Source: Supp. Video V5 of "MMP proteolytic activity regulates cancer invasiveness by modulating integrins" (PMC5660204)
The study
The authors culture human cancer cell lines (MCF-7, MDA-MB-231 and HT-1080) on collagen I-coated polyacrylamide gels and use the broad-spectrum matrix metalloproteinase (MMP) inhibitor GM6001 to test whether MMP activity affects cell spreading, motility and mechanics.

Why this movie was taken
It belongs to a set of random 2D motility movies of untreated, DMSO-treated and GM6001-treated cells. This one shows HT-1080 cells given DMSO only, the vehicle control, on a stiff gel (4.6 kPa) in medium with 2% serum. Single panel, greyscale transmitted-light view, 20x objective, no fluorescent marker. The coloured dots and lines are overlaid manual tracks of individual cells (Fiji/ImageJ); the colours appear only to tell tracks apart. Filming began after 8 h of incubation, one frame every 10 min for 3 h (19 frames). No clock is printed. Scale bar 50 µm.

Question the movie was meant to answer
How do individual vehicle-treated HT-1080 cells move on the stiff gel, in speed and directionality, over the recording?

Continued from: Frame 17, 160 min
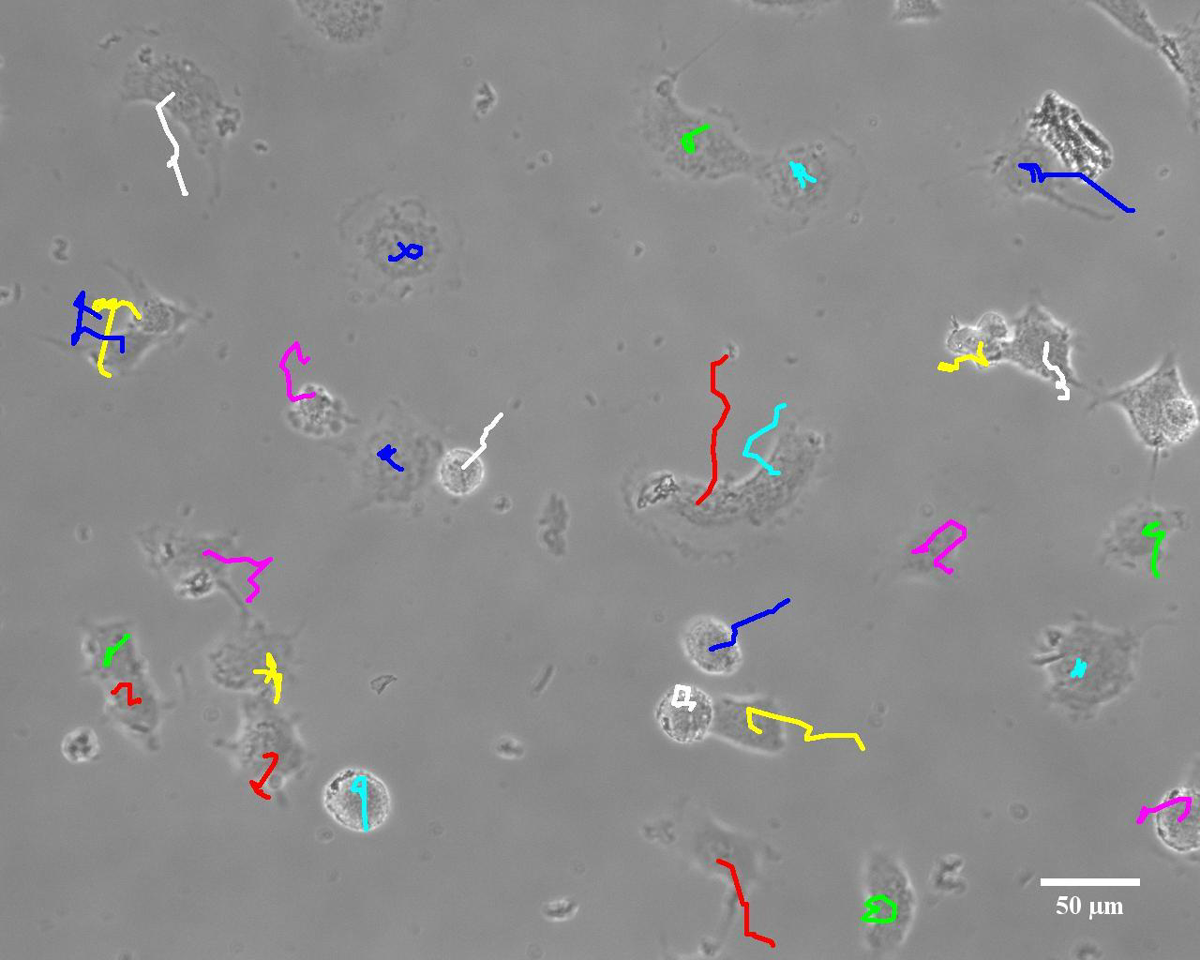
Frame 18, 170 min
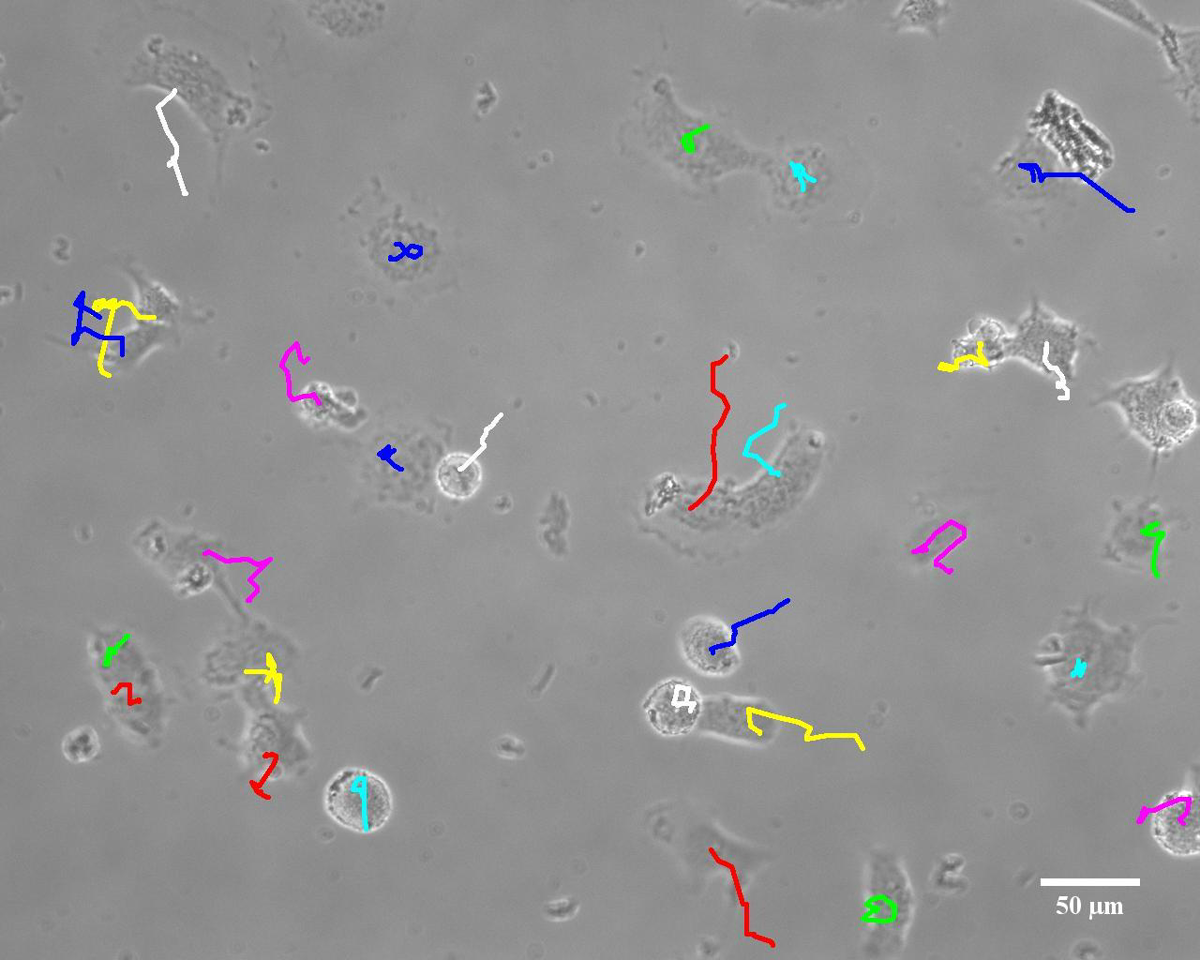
The HT-1080 cells mostly hold their positions while remodelling their edges, so shape change outpaces travel. In the central pair both bodies creep forward only about 2-3 µm. The partner's outer end loses its ruffled fringe and draws into a smooth, tapered tip. Protrusion has probably weakened there while myosin keeps the concave rear taut, and the shared lamella edge gains little ground.

The fan-shaped cell at the bottom moves roughly 6 µm as its tail shortens, consistent with rear adhesions letting go. The large spread cell at right draws its margin inward between sharper points, as if adhesions persist at the tips while the edge contracts.

The lobed cell at left stretches into an elongated, knobbly shape, and the one at right packs closer to its neighbour; neither resolves into daughters. The two round cells still show no furrow. The lower one shifts about 6 µm away from the flattened cell's far end, without its marker following, so its track misses the movement.

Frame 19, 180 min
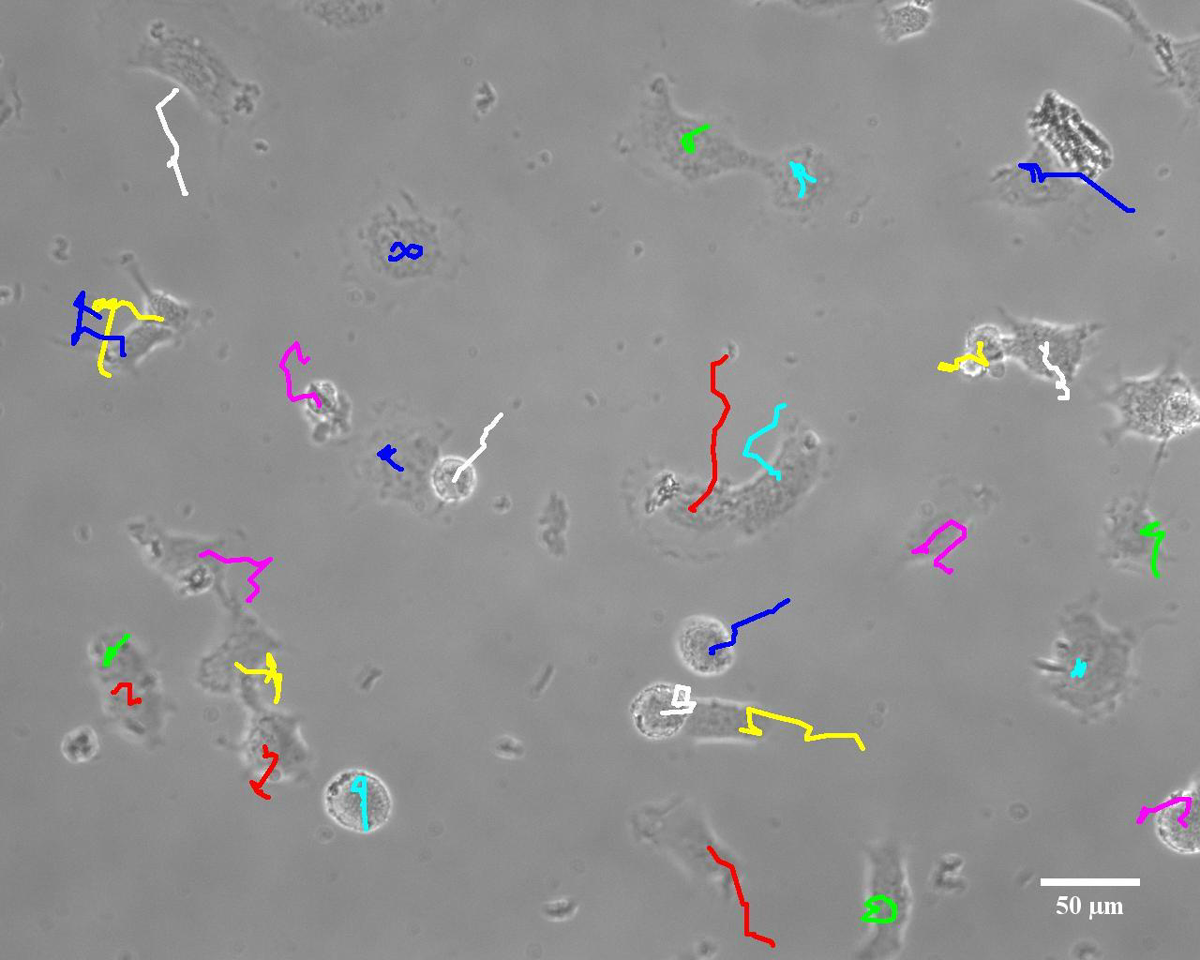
The HT-1080 cells end the movie still remodelling, while their best migrant stalls. The central pair barely moves, and its lamella gains no clear ground, so its cells probably keep their grip without net protrusion. The lower round cell and the flattened cell attached to it shift together about 5 µm. That fits one pulling the other, and the round cell's longer track step is mostly its marker catching up.

Elsewhere, the upper-left cell withdraws its tail, the left-edge pair extends a thin process, and the fan-shaped cell stretches its front as its body lags. Both lobed cells rearrange again without resolving into daughters. That favours blebbing at left, where it is long-lasting. The chain cell could still be a late or failed division, because untreated cells in the companion movie also turned lobed as they cleaved. The two round cells still lack a furrow.

Over 3 h, the leading central cell's marker travels about 80 µm fairly straight, or about 87 µm relative to the gel because drift ran the other way, whereas many neighbours end within about 25 µm of their starts. Vehicle-treated motility is therefore heterogeneous and intermittent; this movie alone cannot show what MMPs contribute.

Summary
HT-1080 cells move by coupling actin-driven protrusion and collagen adhesion to myosin contraction and rear release. Here those steps were often out of balance. Between 0 and 10 min many cells retracted their processes, possibly after disturbance, and most respread by 40 min. From 50 to 100 min several cells rounded, and one small cell at left began to bleb. One rounded cell respread by about 120 min, while others stayed spherical to the end without a visible furrow.

Productive crawling was limited to a few cells. The central pair advanced behind a shared lamella, mainly between 70 and 130 min, then slowed and stalled. The bottom-edge cell opened a fan-shaped front and shortened its tail from about 100 min. The upper-left cell shifted late, becoming crescent-shaped. Many others reshaped their margins, tugged on neighbours or stayed tethered with little travel.

Reversible adhesion and variable cortical tension would explain this mixture, but the movie shows neither integrins, myosin nor MMP activity.

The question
The movie answers this partly. Marker paths suggest roughly 10-30 µm/h, with pauses; for comparison, HT-1080 cells on collagen-coated plastic averaged about 0.21 µm/min, or 13 µm/h, over 24 h (PMC1762019). The leading central cell is fastest, about 80 µm net in 3 h along a nearly straight path (net/path about 0.9; 40, 100 and 160 min frames), or 87 µm relative to the gel. Part of that is its marker shifting within the cell. The upper-left and bottom-edge cells each cover about 46 µm relative to the gel. The large cell left of the upper centre seems to loop back to its start, but only because drift cancels about 17 µm of displacement.

Speed and directionality therefore vary widely, with a median net displacement near 25 µm. Debris drifts about 17 µm in all, some 12 µm of it by 50 min, and some markers lag or switch between process and body, so short tracks are unreliable. Nothing in this movie alone shows an MMP effect.

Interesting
1. No cell is spherical at 0 min, but about five are at 180 min. The two below the central pair stay round for about two hours. In the untreated companion movie two cells rounded for about 70-90 min and then cleaved between frames, so these two outlast that. Delayed mitosis, adhesion loss or stress could explain this; partial adhesion loss alone can round interphase HeLa cells through actomyosin (PMC10165398). I am confident of the rounding, not the cause. H2B-GFP, a viability dye, varied light exposure and ROCK inhibition would separate these.

2. Two lobed cells change shape repeatedly: the left one from about 50 min, the right-hand chain cell after about 120 min. Blebbing is likely at left. The chain cell had been round since 60 min, so late or failed cytokinesis is also plausible there. High cortical tension or early apoptosis could explain either. LifeAct with a membrane marker, H2B-GFP, annexin V and blebbistatin would help.

3. The central pair travels farthest while sharing a lamella, so contact may stabilise its polarity. This is one pair, so confidence is low. Mixed membrane colours would distinguish overlap from fusion; comparing many pairs with single cells, with and without N-cadherin knockdown, would test the benefit.

